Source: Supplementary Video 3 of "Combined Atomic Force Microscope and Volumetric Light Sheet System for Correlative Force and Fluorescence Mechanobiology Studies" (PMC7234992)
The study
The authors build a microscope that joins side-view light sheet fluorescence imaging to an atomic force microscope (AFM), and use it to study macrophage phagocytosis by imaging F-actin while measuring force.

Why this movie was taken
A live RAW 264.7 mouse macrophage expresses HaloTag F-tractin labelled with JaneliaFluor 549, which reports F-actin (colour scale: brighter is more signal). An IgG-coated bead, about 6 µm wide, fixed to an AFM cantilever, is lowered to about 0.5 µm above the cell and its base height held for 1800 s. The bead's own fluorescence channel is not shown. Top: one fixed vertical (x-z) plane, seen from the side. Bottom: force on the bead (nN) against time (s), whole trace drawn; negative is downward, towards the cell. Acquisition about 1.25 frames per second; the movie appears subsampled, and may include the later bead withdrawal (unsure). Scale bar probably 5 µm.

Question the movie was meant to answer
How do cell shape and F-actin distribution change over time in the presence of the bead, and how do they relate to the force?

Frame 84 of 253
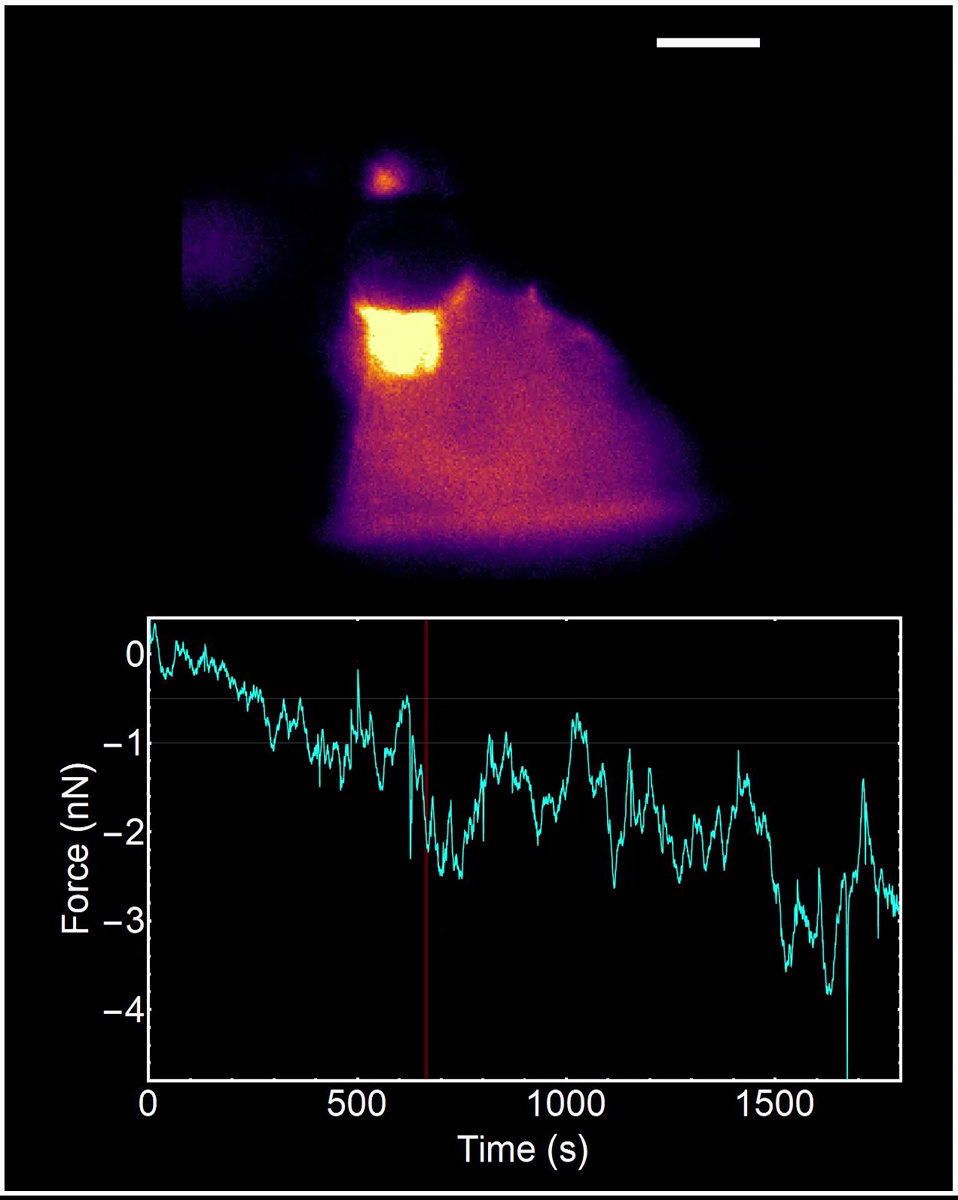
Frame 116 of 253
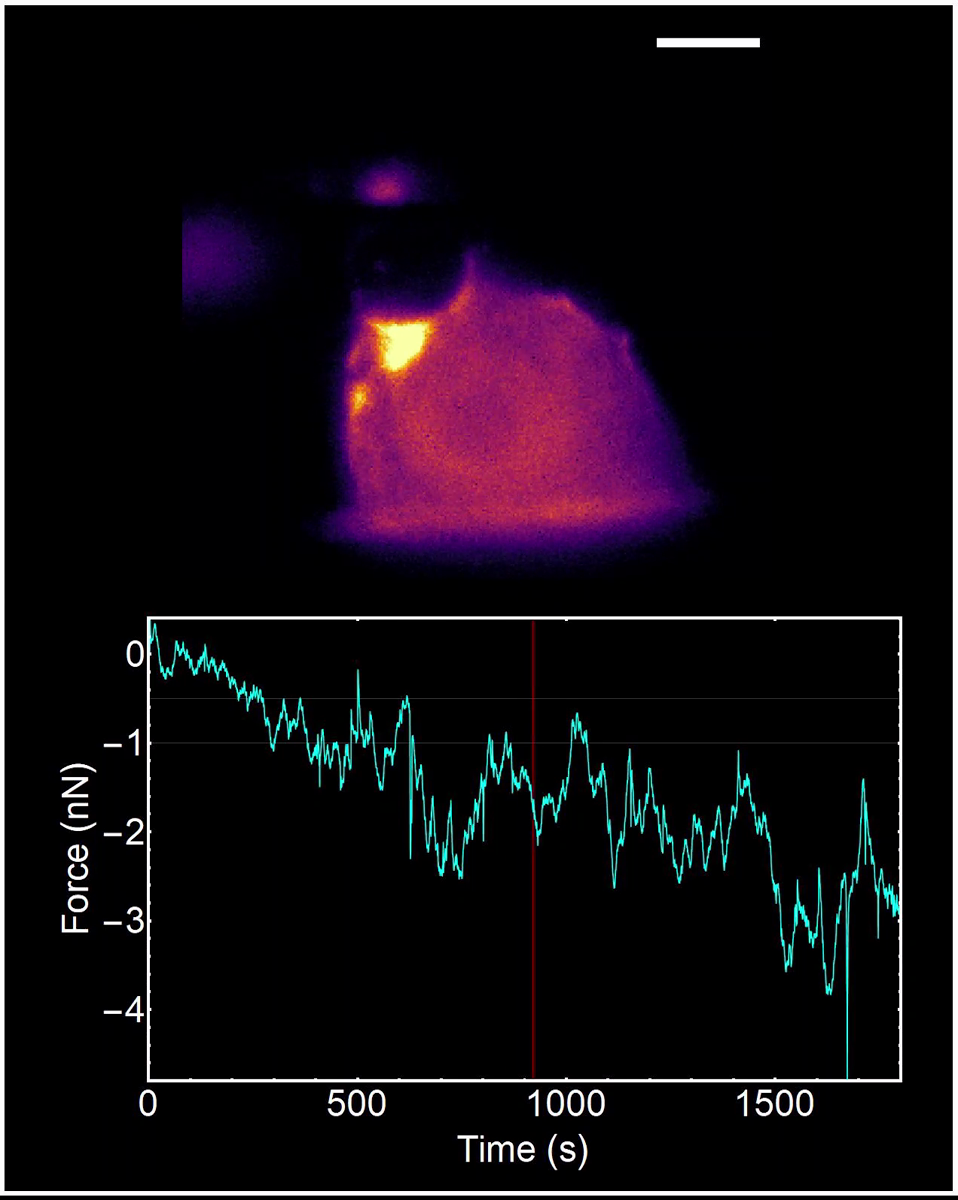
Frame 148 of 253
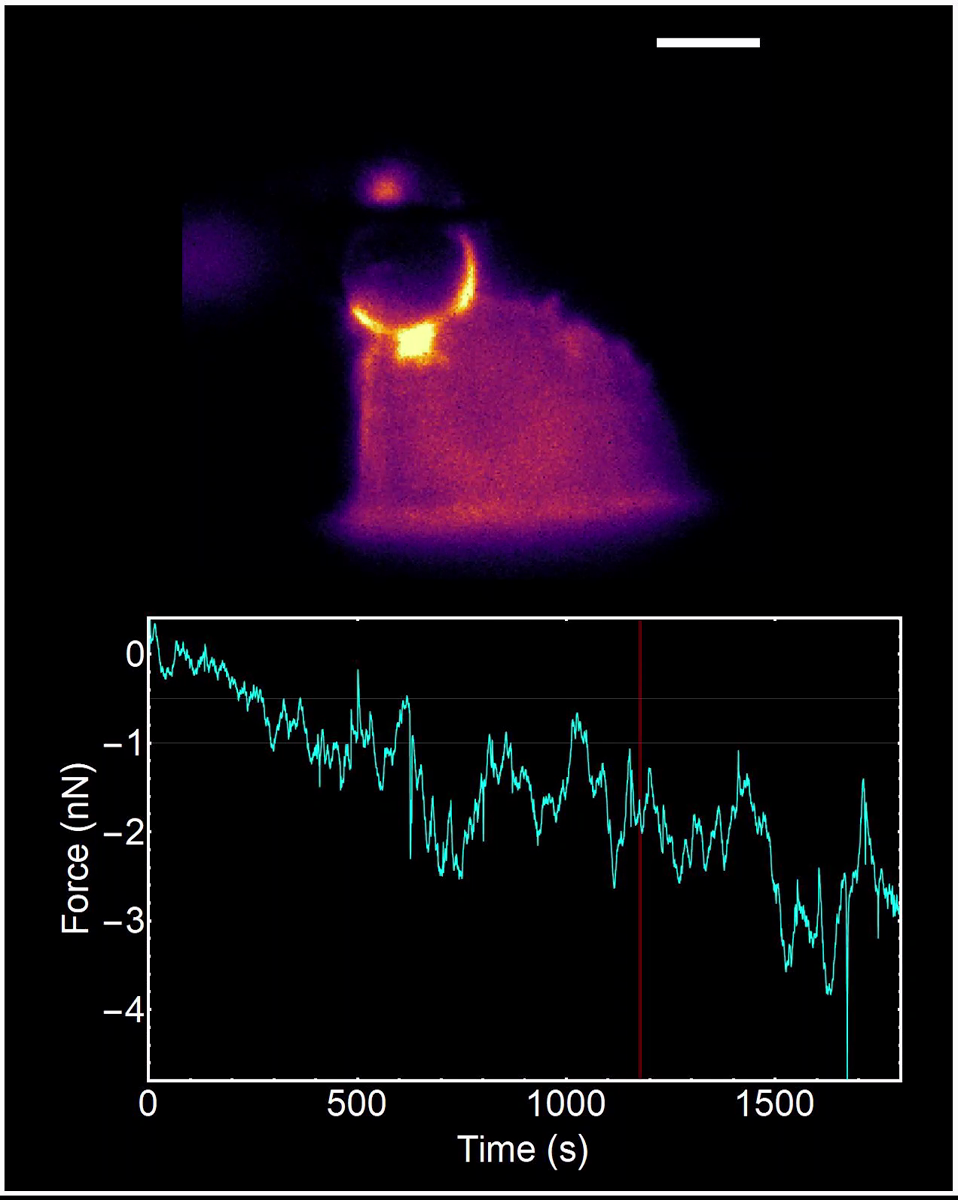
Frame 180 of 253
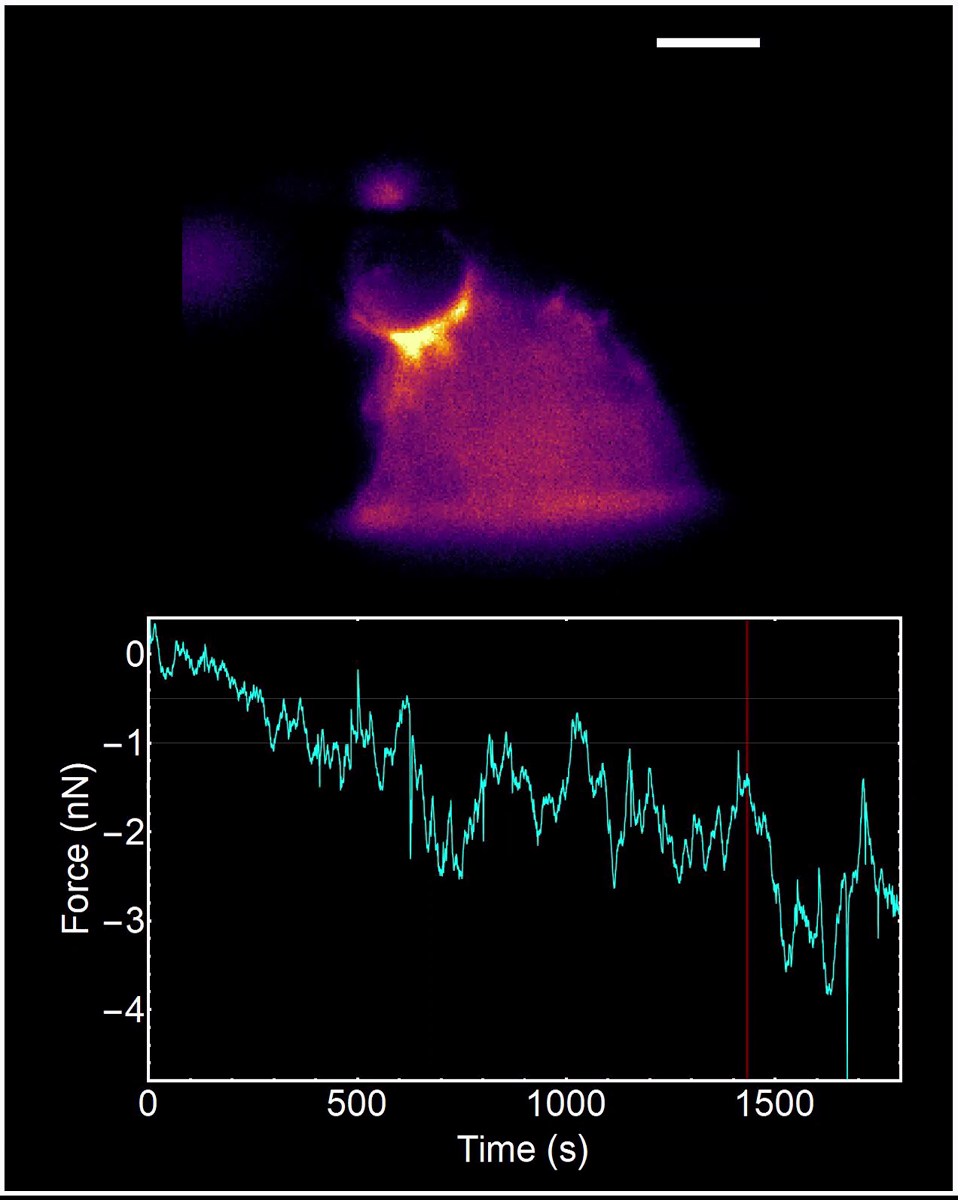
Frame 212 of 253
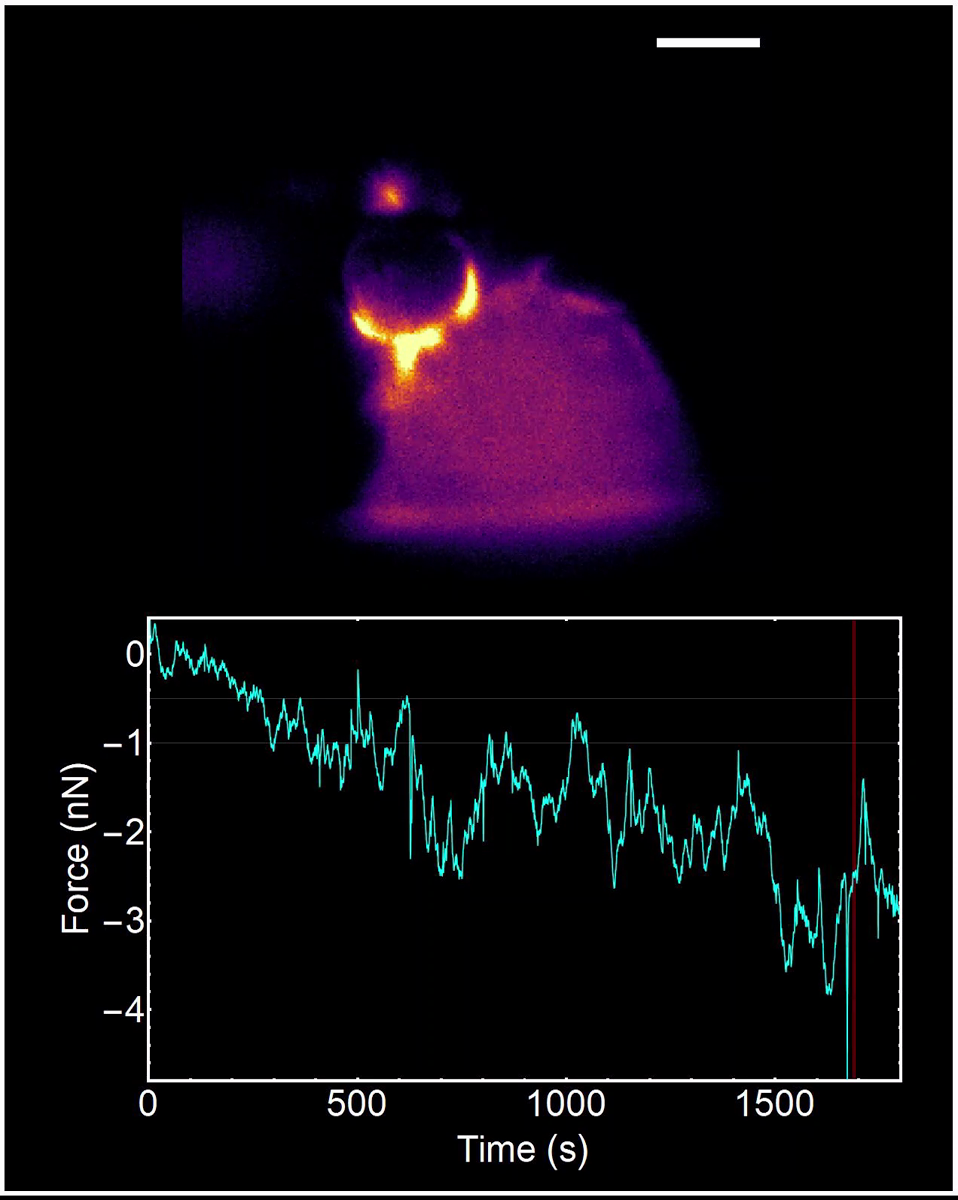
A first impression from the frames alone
A dense F-actin plug persists at the cup base for the whole encounter and through withdrawal. In IgG phagocytosis, F-actin commonly clears from the cup base as the rim advances. Here the base stays the brightest F-actin site from frame 80 to frame 253, narrowing from a block to an inward-pointing wedge while arms come and go. It is still attached when the cantilever lifts the bead, and the tail grows from it. It may be an adhesion-like anchor rather than a stage of cup closure, perhaps stabilised because the target cannot move inward.

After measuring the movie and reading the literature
A lasting actin plug under a held bead
In one of three macrophages filmed trying to swallow a bead held on a lever, a dense actin plug formed in a small pocket under the bead, shrank over about 20 minutes without disappearing, and stayed attached when the bead was lifted.

A macrophage that meets a large antibody-coated bead normally builds actin under it, then clears that actin from the bottom of the cup as the rim climbs; with free 8.3 um beads this takes about three minutes. In this cell, whose bead is fixed to a cantilever, the bottom does not clear. The display-saturated area beneath the bead is never zero from frame 80 to frame 253, and the largest saturated object lies there in all 174 frames. That is roughly twenty minutes of holding, plus withdrawal. Area falls from 7.6-9.9 to about 1.5-2 um2 as a block becomes an inward wedge, while the cup arms come and go. When the bead is raised, the bright tail below it lengthens from 2.4 to 9.5 um, then settles near 6.5 um.

The tests that the anchor idea needs are missing. There are no adhesion, motor or lipid markers, no turnover measurement and no free beads. The one available test of load is null: plug area does not follow force better than shifted traces do. The tail shows a connection; stretched cortex would look the same.

It is one cell of three. Video 4, with a bead held the same way, makes a late smooth crescent whose saturated area nearly vanishes in withdrawal. Video 6 has a lasting patch under the bead that nearly halves in brightness. Holding the bead is therefore not sufficient for this plug.

Other measurements also limit the claim. The plug is clipped by the colour scale. The cytoplasm dims by about a quarter and the cantilever sinks up to 1 um. The paper's unclipped kymograph of this cell shows the base peak fading, with nearly uniform signal after about 1530 s. 'Brightest throughout' is a statement about this display only.

What the first reader did not note is the origin: an actin-lined pit under the bead (frames 64-68) becomes a roofed hole, a ring in section, and is filled by frame 84. A trapped ruffle pocket is a likely trigger, inferred from one plane.

The most economical account is a stalled cup whose actin is not switched off, settling into podosome-like contacts (about 50%). Lasting actin in abortive cups (PMC4634337) and basal podosomes in this cell line (PMC13142426) are known; the authors write 'podosome-like' of another cell and plot base actin here without discussing its persistence in the text read. What is left as new is a single undrugged example with a pocket origin and a withdrawal tail.

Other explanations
(1) Actin burst around a closing ruffle pocket trapped under the bead: about 20% as the whole story, about 60% as the trigger. For: pit, roofed hole, ring and fill-in at frames 64-84. Against: one plane cannot prove closure; seen in 1 cell; a burst alone does not explain 20 further minutes. (2) Load-stabilised adhesion anchor (first reader's idea): about 10%. For: remains connected, and the tail and area rise just after lifting. Against: during the hold, plug area does not follow force (raw 0.46, circular-shift p = 0.44; detrended -0.05, p = 0.79); the plug shrinks over the hold; Video 4 lacks it; no marker. A stretched pre-existing cortex would give the same tail. (3) Display or optical effect (clipping, lensing by the bead, plane drift): about 5% for existence, though it certainly exaggerates size and hides fading. Against: the unclipped kymograph has the same base peak and the plug moves up with the bead. (4) Ordinary stage of cup closure: about 3%. The rest, about 12%, is unassigned.

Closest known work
Nearest: PMC4634337 (passages opened): with 8.3 um IgG beads F-actin leaves the cup base by about 3 min, and PI3K block leaves shallow abortive cups with lasting actin. Same: lasting base actin in an unfinished cup. Differs: drug, free beads. PMC13142426 (passages opened): basal podosomes in 84.1% of early cups of wild-type RAW cells; early stage, free beads. PMC8585483 (passages opened): actin about 5-fold higher at the front than at the base, early pulling at the base, slightly more base actin when myosin II is blocked; free soft targets. PMC9329332 (passages opened): podosomes with talin and paxillin in frustrated phagocytosis on flat IgG disks. PMC6425032 (passages opened): clumped, slowly turning-over actin at Fc adhesions without Myo1e/f; mutant cells. PMC7614961, PMC7616836: search results only. Left as new: one undrugged cell with a held bead, a pocket that fills to form the plug, and a tail on withdrawal.

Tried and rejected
Plug area against force: null against circularly shifted traces over frames 80-225, 80-144 and 145-225. An earlier rank test with p near 1e-8 treated neighbouring frames as independent and used a poorly isolated trace; dropped. Force calibration failed (axis labels merged), so force is unitless here. Absolute plug brightness cannot be measured (clipped). Cantilever-spot tracking failed in withdrawal and was replaced by a ring fit. Duplicate frames: none found.

